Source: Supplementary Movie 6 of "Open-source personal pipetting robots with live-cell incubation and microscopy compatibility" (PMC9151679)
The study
The authors build PHIL, a small 3D-printed pipetting robot that sits on a microscope stage, and test whether it can exchange media in standard culture plates while cells are being imaged.

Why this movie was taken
It tests the robot on non-adherent live cells. Freshly sorted primary mouse granulocyte-monocyte progenitors (GMPs) sit in a 24-well plate coated with anti-CD43 antibody, used to reduce cell movement. Cells were imaged for about 1 h, then half of the wells were washed by the robot with 1 mL base medium at 50 µL/s; the word "Washed" is printed in the later part of this movie. Single greyscale panel, apparently transmitted light, with no fluorescent marker shown. Coloured circles appear to mark individually tracked cells (their meaning is not stated). One image every 9 min; the clock reads hh:mm although "min" is printed beside it, running from 00:00 to 02:06. Some video frames are repeats. No scale bar.

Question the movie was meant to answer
What happens to the positions and number of the cells across an automated media wash?

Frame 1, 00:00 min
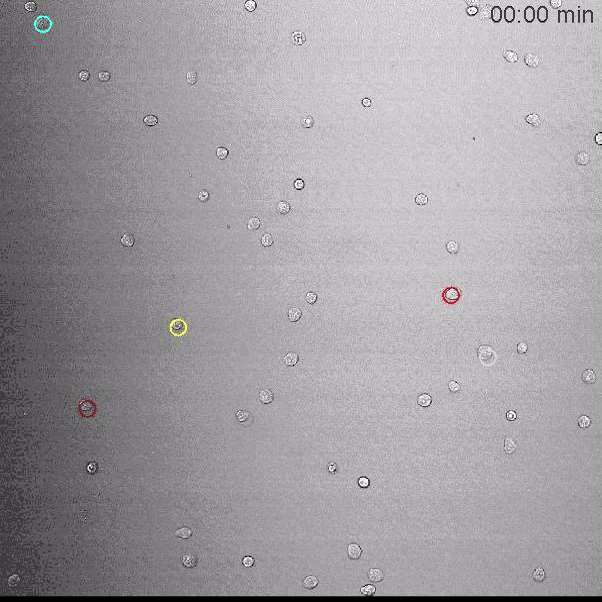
Granulocyte-monocyte progenitors are bone-marrow cells committed to making neutrophils, monocytes and macrophages. In culture they divide and mature without anchoring firmly to plain plastic, so they crawl, roll or drift, and flowing medium easily carries them off. Here antibody on the plate binds CD43, a long, heavily sialylated mucin abundant on blood cells. Many such bonds should hold each cell by its surface coat while leaving the membrane and the actin cortex beneath it free to change shape. The wash will test whether those bonds resist the drag of flowing medium, so that each progenitor can still be recognised by its position afterwards.

Before any wash, roughly fifty cells have settled as a sparse, mostly single-cell layer, which makes confusing neighbours less likely. Most are rounded, as expected of freshly sorted progenitors, but a few are oval or drawn to a point. Some are smaller with a sharp dark outline; these may be less spread, differently focused or unhealthy, and without a viability marker I cannot choose. Six cells carry drawn rings of one size; two of these are so faint that they could be mistaken for a skirt of spread membrane. One still frame cannot show how firmly any cell is held.

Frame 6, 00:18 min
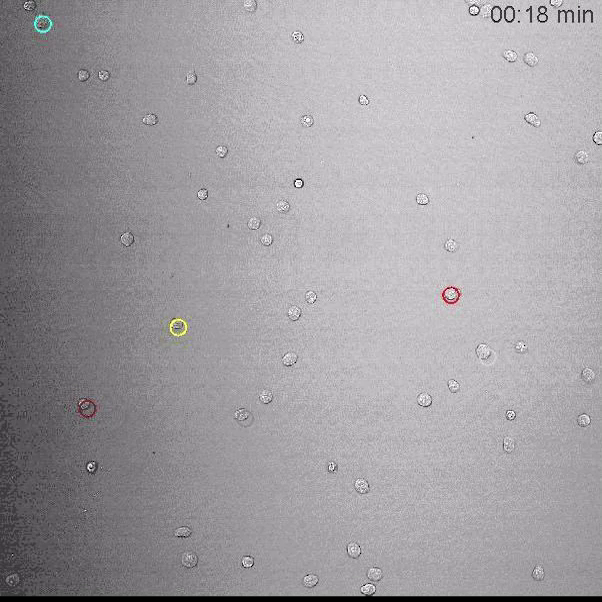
The progenitors stay held by their CD43 bonds while reshaping within a small footprint, so the anchor restrains travel without freezing the cell surface. Over 18 min, essentially every cell can be matched to its starting position, with no clear division or loss. Most displacements are a small fraction of a cell diameter, and fixed specks shift slightly too, so part of this is stage drift.

A lower neighbour with a sharp dark outline changes most. It is broader by 9 min but still thinly rimmed, and by 18 min it has lost that rim, become textured and shifted its centre by about a third of a cell diameter. Its cortex probably relaxes as it flattens onto the antibody, spreading further on one side than the other. Another cell near the centre softens by 9 min, then rounds up again. Such changes favour living, contractile cells over dead ones, though a cell shifting in focus could look similar.

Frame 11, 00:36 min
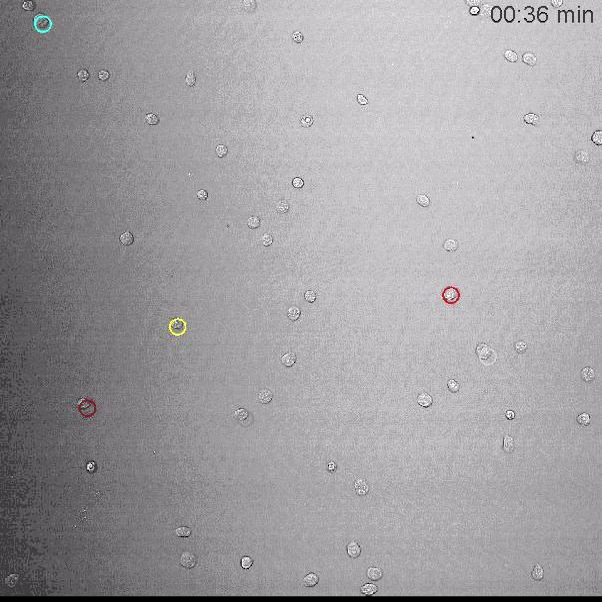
The progenitors keep remodelling their cortex with very little net travel, as expected if each cell is tethered at many points but its actomyosin remains active. The central cell that had rounded into a small, sharply outlined body is still compact and dark-rimmed at 27 min, though it bulges to one side. By 36 min it has broadened, its rim is thinner and its interior textured. Its earlier rounding was therefore reversible, which fits a cycle of cortical contraction and relaxation better than death. Its neighbours keep their appearance, so a field-wide focus change is unlikely, though this cell alone could have shifted in height.

Elsewhere, one elongated cell shortens, an oval one rounds up, and a round one tapers. These changes are not synchronised, so each cell's own cytoskeleton probably drives them, rather than flow or a shared stimulus.

I see no clear division, loss or arrival, unsurprising over 18 min in cells whose cycle lasts many hours. This gives a stable pre-wash baseline, but still says nothing about resistance to drag.

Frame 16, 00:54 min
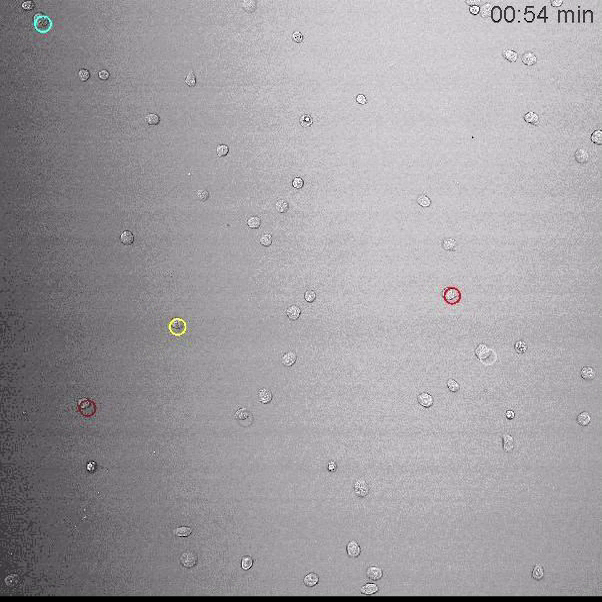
The progenitors remain tethered and keep changing shape on the spot, so nearly an hour on the antibody has neither released them nor made them spread broadly. One elongated progenitor shortens to a nearly round outline, while another, shortest at 36 min, lengthens by 54 min. A compact cell in the upper left half of the group loses its sharp dark rim by 45 min and stays soft, probably because its cortex relaxed, though a change in its height could look the same. These opposite changes again point to each cell's own actomyosin.

One progenitor at the right behaves differently: its interior becomes coarsely beaded at 45 min and more so at 54 min, while its neighbours keep their texture. Blebbing or early apoptosis would produce such lumps, but so could vacuoles, and no death marker is present. Because it happens in still medium, the wash cannot be its cause.

Three of the smallest sharp-rimmed cells in the lower half stay compact throughout. They may be tightly contracted, barely spread or dying; persistent rounding alone cannot decide.

Every clearly visible cell can still be matched, with no evident division or loss. Restraint in still medium is therefore stable, but its strength under flow remains untested.

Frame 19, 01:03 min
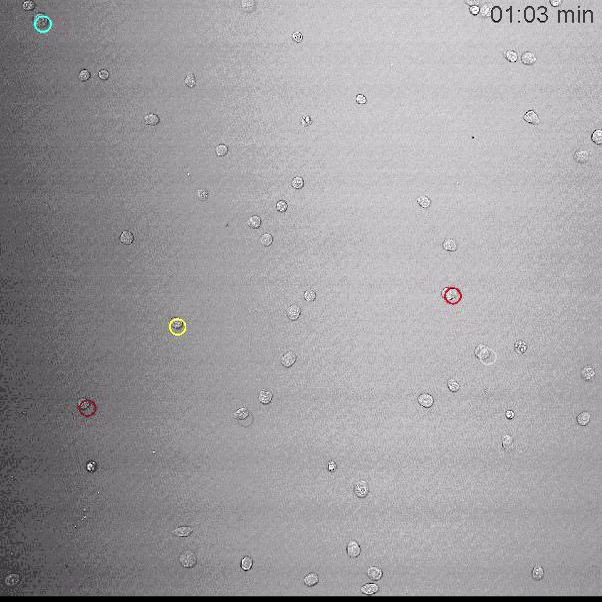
The progenitors are still held in place while their cortex remodels, and with no "Washed" label yet, I read this as the last part of the still-medium baseline. The anchorage is not rigid: the lower cell that lost its dark outline early on has crept about six-tenths of a cell diameter in the hour, the largest clear movement here, while most cells have moved about a tenth.

The sharpest change is in one progenitor near the top of the group. Until 54 min it was a rounded cell with a bright inclusion; by 01:03 its smooth outline has broken into a smaller cluster of coarse lobes. Apoptotic fragmentation or vigorous blebbing is the likely reading, though no death marker confirms it, and it precedes the wash.

Elsewhere, an already elongated cell low in the group draws out into a spindle with two pointed ends, and a ringed cell above it turns from roughly round to oblique and tapered. Meanwhile, the tapered cell in the upper left half loses its sharp tip, and an elongated cell on the lower right shortens. These changes do not share an axis, as flow would tend to impose, so local actin protrusion and actomyosin contraction against CD43 bonds probably produce them.

The three small, sharp-rimmed cells remain compact. Every clear cell can be matched, with no evident division or loss, so any sudden loss or displacement after the wash should stand out.

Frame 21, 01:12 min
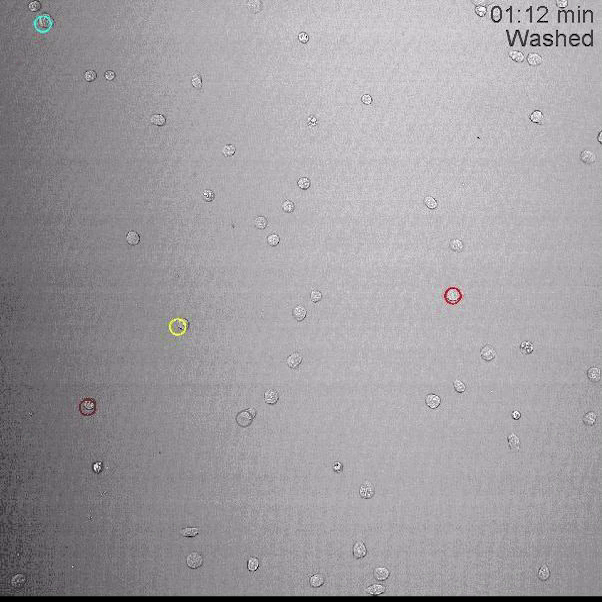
The progenitors withstand the wash: every clear cell from 01:03 min can be matched beside the same neighbours at 01:12 min, with no evident loss, arrival or division. The whole population shifts sideways by a little under half a cell diameter, but specks on the plate shift by nearly the same amount, so the plate or stage moved rather than the cells being dragged. Once that common shift is removed, a typical cell has moved only about 3% of its diameter, no more than in some earlier steps without flow. CD43 bonds probably shared the brief drag across many contacts, so no cell peeled off or rolled. The force felt here is unknown, because it depends on where the pipette tip sat, and no uncoated well is shown for comparison.

The cells also keep remodelling. The low spindle blunts its pointed ends, and one cell at the upper right rounds up. The soft-looking cell in the upper left half regains contrast, but as a coarsely beaded body, and the lobed cell near the top stays lobed and attached. Some specks change from bright to dark in the same step, so a small focus change accompanies the wash, and changes in texture alone should be read cautiously.

Even the three compact, sharp-rimmed cells stay attached, so compactness did not mean weak attachment.

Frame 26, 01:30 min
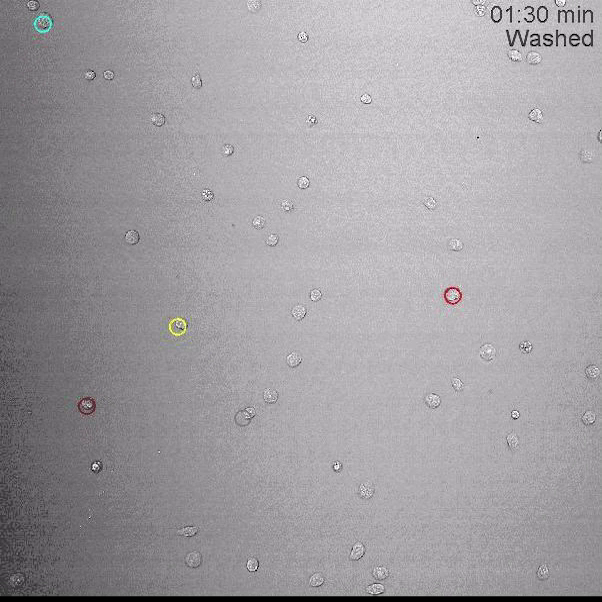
The progenitors keep their hold in the fresh medium, with no sign of delayed release. Every clear cell still sits beside the same neighbours at 01:30 min, and the cells settle back together by a few hundredths of a cell diameter, as plate specks also tend to. Bonds badly weakened by the wash might have let cells loosen gradually, so this argues against progressive unbinding, although shedding over longer times remains possible.

The cortex also stays active. The low spindle, blunted just after the wash, draws out one tapering tip by 01:21 min and a finer one by 01:30 min, so its blunting was reversible. Another low, oval progenitor lengthens obliquely, while an oval one in the upper left half rounds up. These differing changes again fit local actin protrusion and actomyosin contraction better than a lasting response to flow.

The beaded cell at the right, the beaded one in the upper left half and the lobed one near the top keep their coarse texture, so this appearance lasts and is not a passing flicker of focus. If they are dying, they are doing so without letting go. The three compact, sharp-rimmed cells neither spread nor detach, leaving their health unresolved. I see no clear division.

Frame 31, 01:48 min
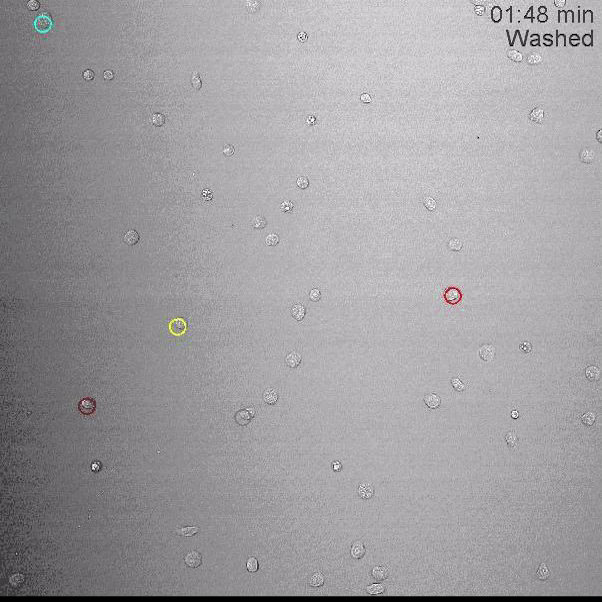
The progenitors remain anchored at least 36 min after the wash, and each clear cell still sits beside the same neighbours. With no evident loss, arrival or division, delayed release becomes less likely, since weakened CD43 attachments have had more time to fail under the cells' own pulling.

That pulling probably continues, because shapes still change on the spot. The low spindle pulls in slightly by 01:39 min but is drawn out again by 01:48 min, when it is about one and a half times as long as wide, its most elongated shape so far. Its body hardly travels, so it is stretching across its footprint rather than migrating. The low, oblique oval cell rounds up over the same two steps, while a progenitor toward the upper right becomes more triangular. Local actin protrusion and cortical contraction could produce these separate changes.

A second cell near the centre, smooth before the wash, now shows a growing bright lump and a coarser interior, resembling the beaded cells described earlier. Blebbing or early apoptosis could explain it. Meanwhile the ringed cell left of centre softens only in the last step, while the compact, sharp-rimmed cell below it stays crisp, which favours local changes in each cell over a field-wide focus shift.

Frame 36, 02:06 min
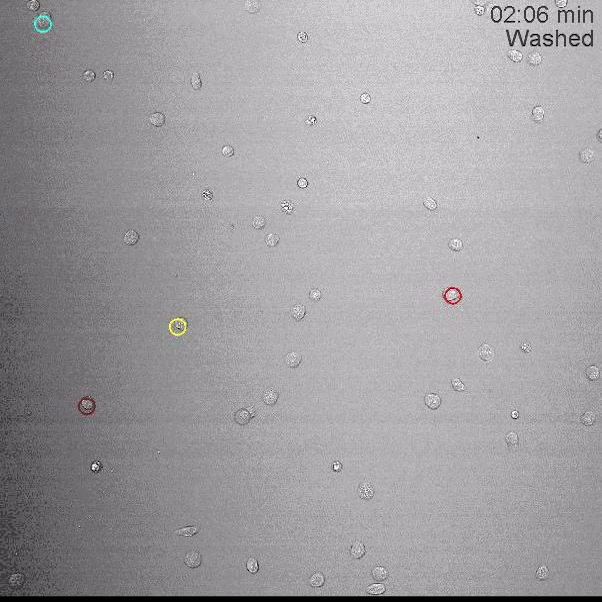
The progenitors finish the movie where the wash left them: 54 min after the first "Washed" frame, every clear cell still sits beside the same neighbours, with no evident loss, arrival or division. CD43 anchoring has therefore kept cell identity readable by position in this field, although without an uncoated well its contribution remains inferred.

The cells still pull against that anchorage. In the ringed cell left of the lower centre, the body shifts slightly toward its ring over two steps, leaving a narrow projection on the opposite side by 02:06 min. Probably cortical contraction moved the body while the tail stayed bound. In migrating T cells, CD43 gathers at the rear (PMC3826749), which would suit this, but its location is not shown here. The low spindle stays stretched, about a quarter longer than just after the wash, and the triangular cell at the upper right becomes rounder and two-lobed. The central cell that contracted early in the movie shrinks again behind a crisp dark rim in the last step, so its contraction is recurrent.

Beside it, the second central cell is now coarsely beaded, and the beaded cell at the right shrinks. Four progenitors thus look lobed or beaded, all still attached, so staying attached does not by itself mean staying healthy. The three compact cells also remain, their viability unresolved.

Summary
Granulocyte-monocyte progenitors grip plain plastic weakly, so flowing medium easily displaces them. Here antibody on the plate probably holds many CD43 molecules on each cell, limiting travel while leaving the actin cortex free to change shape. From 00:00 to 01:03, about fifty progenitors kept their positions in still medium while individual cells lengthened, rounded up or spread slightly; one flattening cell crept about six-tenths of a diameter. Neighbours changed in different ways, which points to each cell's own actomyosin rather than a shared stimulus.

The wash fell between 01:03 and 01:12. Cells and plate specks then shifted together by a little under half a cell diameter, as expected if the plate or stage moved rather than the cells sliding. Beyond that shift, a typical cell moved about 3% of its diameter, within the range of steps without flow. No clear cell was lost, and none loosened by 02:06. Reshaping continued: one low spindle stretched by about a quarter, and a central cell contracted again. Four cells became lobed or beaded, two of them before the wash, and stayed attached.

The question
The progenitors kept both their positions relative to neighbours and their number across the wash. The 01:03 and 01:12 frames show this directly, and those to 02:06 show no delayed release. Only a common shift, largely shared by plate specks, and small individual movements occurred. Cells at the field edge or under the clock cannot be counted reliably.

For this field, the answer is clear. More broadly it is partial: the movie shows one washed field, no unwashed well and no uncoated control, so it cannot show how much CD43 antibody contributed, what force the cells felt or whether other regions of the well fared as well.

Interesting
Four of about fifty progenitors turn coarsely lobed or beaded while their neighbours do not: one at the right by 00:54, one near the top at 01:03, one in the upper left half at 01:12 and one near the centre by 02:06. Apoptosis after sorting is a likely guess, but blebbing need not be fatal; a stressed neuronal line can recover from it (PMC10329692). Since two cases precede the wash, it is not their cause; whether it contributed to the later two is unknown. Annexin V with a viability dye, compared with unwashed and uncoated wells, would help.

Some cells reverse their shape. A central cell is compact at 00:18 and 00:27, broad for over an hour, then compact again at 02:06. The shape change is clear, but contraction against fixed bonds is a guess; faster imaging of F-actin with myosin inhibition would test it.

No division is clear in two hours. Actively cycling progenitors might have produced several, so sorting stress or CD43 crosslinking may delay division. The upper-right cell looks two-lobed at 02:06, so this is weak; a cell-cycle reporter and overnight tracking on different coatings would test it.

